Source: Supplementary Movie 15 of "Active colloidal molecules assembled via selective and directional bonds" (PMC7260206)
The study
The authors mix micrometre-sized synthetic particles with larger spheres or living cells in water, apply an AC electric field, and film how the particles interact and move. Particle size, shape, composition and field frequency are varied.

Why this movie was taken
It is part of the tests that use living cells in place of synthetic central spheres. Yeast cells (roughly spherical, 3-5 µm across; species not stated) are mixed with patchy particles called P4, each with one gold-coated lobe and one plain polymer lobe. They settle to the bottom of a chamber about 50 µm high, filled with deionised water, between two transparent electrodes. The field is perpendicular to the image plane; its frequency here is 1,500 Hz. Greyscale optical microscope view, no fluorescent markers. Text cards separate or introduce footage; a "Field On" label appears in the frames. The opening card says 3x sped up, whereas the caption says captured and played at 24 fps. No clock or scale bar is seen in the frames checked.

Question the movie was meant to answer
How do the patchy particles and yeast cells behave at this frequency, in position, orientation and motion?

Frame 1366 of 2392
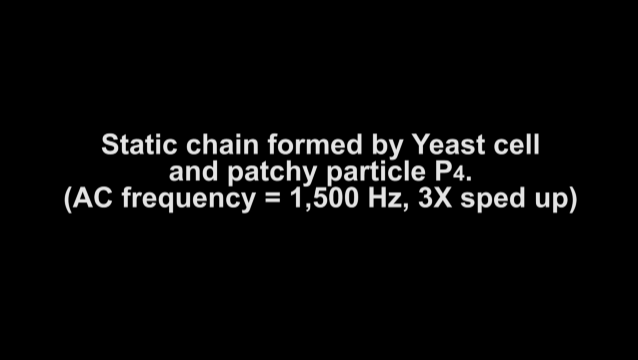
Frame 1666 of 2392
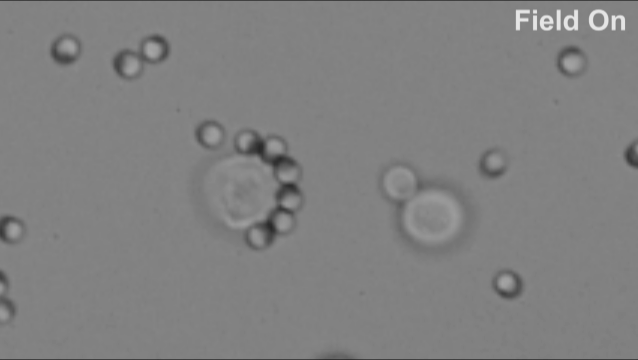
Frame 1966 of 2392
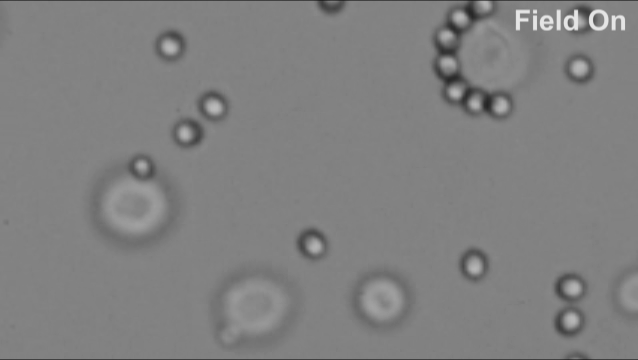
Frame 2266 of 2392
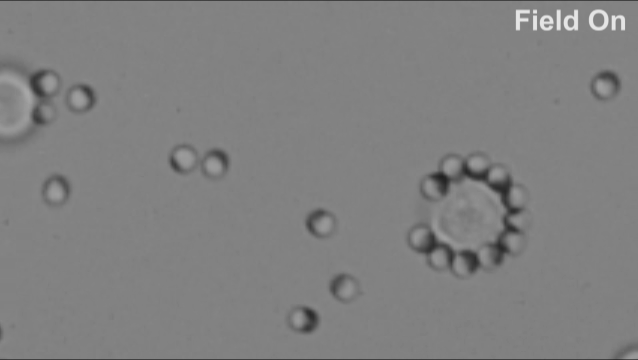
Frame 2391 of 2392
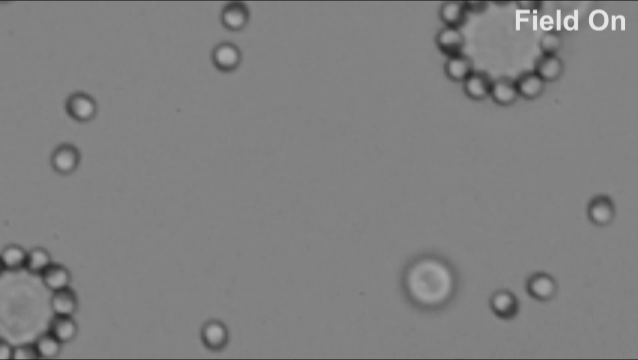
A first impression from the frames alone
Single recruits repeatedly stop or reverse the rotation of cell and chain. Seen: clockwise turning switches to counterclockwise as the seventh particle joins near 1669. It stops around the eighth, resumes clockwise near 2001 with the ninth, and reverses again around the eleventh near 2187. The tenth does not change the sense. Inference: the assembly works as a near-balanced sum of thrusts whose sign one member can set, so a yeast-sized rotor could be switched by adding one particle. Existing members might instead reorient at about the same times.

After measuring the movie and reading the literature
Joining particles sometimes flip a cell's spin
As self-propelled two-faced particles joined one yeast cell one by one, the turning of the cell and its particle chain reversed outright near 2 of 8 arrivals and nearly stopped near 2 others; whether the newcomer itself is the cause was not tested.

Cause first: nothing here tests whether the joining particle itself reverses the rotor. Only every fourth frame was available, lobe tilt cannot be read, and no particle was added or removed on purpose. What follows is timing in one assembly.

The second half of the movie, which the authors label a "static chain", shows a growing arc of P4 particles on an angular yeast cell. Chain positions and the cell's inner texture give the same rotation, so cell and chain turn together. Across 8 recruits the turning clearly reversed at 2 (the 6th and 11th), nearly stopped at 2 (the 8th and 12th) and changed only in speed at 4. Three independent steps, at the 6th, 8th and 11th, exceed anything seen away from recruits; the 10th and 12th do not stand out by size. In 104 overlapping windows away from recruits there was no sign change, but one near-stop happened without a new member, after a visitor brushed the chain. The first reader's account needs correcting: the first flip belongs to the sixth particle, and the eighth joined partly out of view.

The mechanism is open. At the eleventh particle the order can be seen: the recruit is in place by 2185, clockwise turning continues to 2189, then the recruit and two older neighbours slide about 30 degrees along the cell while the others keep their places, and the sense flips. This speaks for rearrangement of the chain. But it is one case of four. No slide accompanies the sixth, and other particles were close to the chain at 2185-2189, so a visitor could have triggered it. Projected lobe orientation did not predict rotation, though contact shading makes that a weak test. The step at the eleventh looks large for one thrust among eleven, by a rough drag estimate only. I put cooperative rearrangement at about 45% and simple addition of thrust at about 30%.

Generality is not shown. The second cell in this movie kept its sense at its sixth member and stalled around its seventh and eighth next to a focus change. Movies 13 and 14 gave no usable test.

The paper reports chain propagation, sliding and stochastic alignment; in the text and figures read, no reversals at recruitment. The nearest opened paper, on bonded Janus chains, already ties torque to the number and orientation of members. What is left as new is a member-by-member rotation record of one yeast-centred chain: a new case of a known kind.

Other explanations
1. Additive near-balanced thrusts, one recruit sets the sign (first reader). About 30%. FOR: no slide at the 6th; steady rates between arrivals; lobe patterns mostly persist. AGAINST: delay and slide at the 11th; step size (rough estimate). Summed in-plane brightness dipole did not track rate (r = 0.17, Spearman p = 0.52, 15 windows), but the proxy is contaminated by contact shading. Joining end does not fix the sign (6th pushed counterclockwise; 8th and 9th, at the same end, clockwise).

2. Existing members reorient. About 10%. FOR: former end members changed moderately at the 6th/7th. AGAINST: none clearly flipped at the 11th. Tilt is unmeasured.

3. Outer visitors or spontaneous changes, with recruitment coincidental. About 14%. FOR: near-stop at 1879-1887 without a recruit; visitors present at the 11th. AGAINST: 0 sign changes in 104 null windows (one assembly, overlapping windows).

4. Tracking artefact. About 1%: two measurements agree and the 6th and 11th reversals show in stills.

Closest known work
Nearest opened: PMC5711812 (passages), bonded Janus bead chains: torque is the sum of bead thrusts, even-numbered chains rotate more, both senses occur, longer chains never switch while dimers and trimers do by 3D turning. Same: number and orientation of members set torque. Differs: fixed chains, no live recruitment, no cell.

PMC7260206 (source, opened): same movie; chain propagation, sliding and alignment-dependent rotation, no recruit-linked reversals in what was read.

Not opened, leads from abstracts only: PMC10191443 (Quincke roller clusters), PMC7251099 (light-reversed propulsion).

Left as new: rotation of one yeast-centred chain followed member by member, with 2 reversals and 2 stops at 8 recruitments. Five literature queries on title/abstract cannot exclude earlier reports (39 include six searches in all).

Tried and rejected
Summed projected lobe brightness as a torque predictor: no correlation. Free-particle speed: linking at 4-frame spacing is close to the random-point distribution. Movie 14 texture tracking: failed. First-segment ring tracking: rough only. Joining end sets direction: fails. Particle count or parity sets direction: reversals at 6 and 11, none at 7, 9, 10; not supported. An early script gave no output and was rerun.

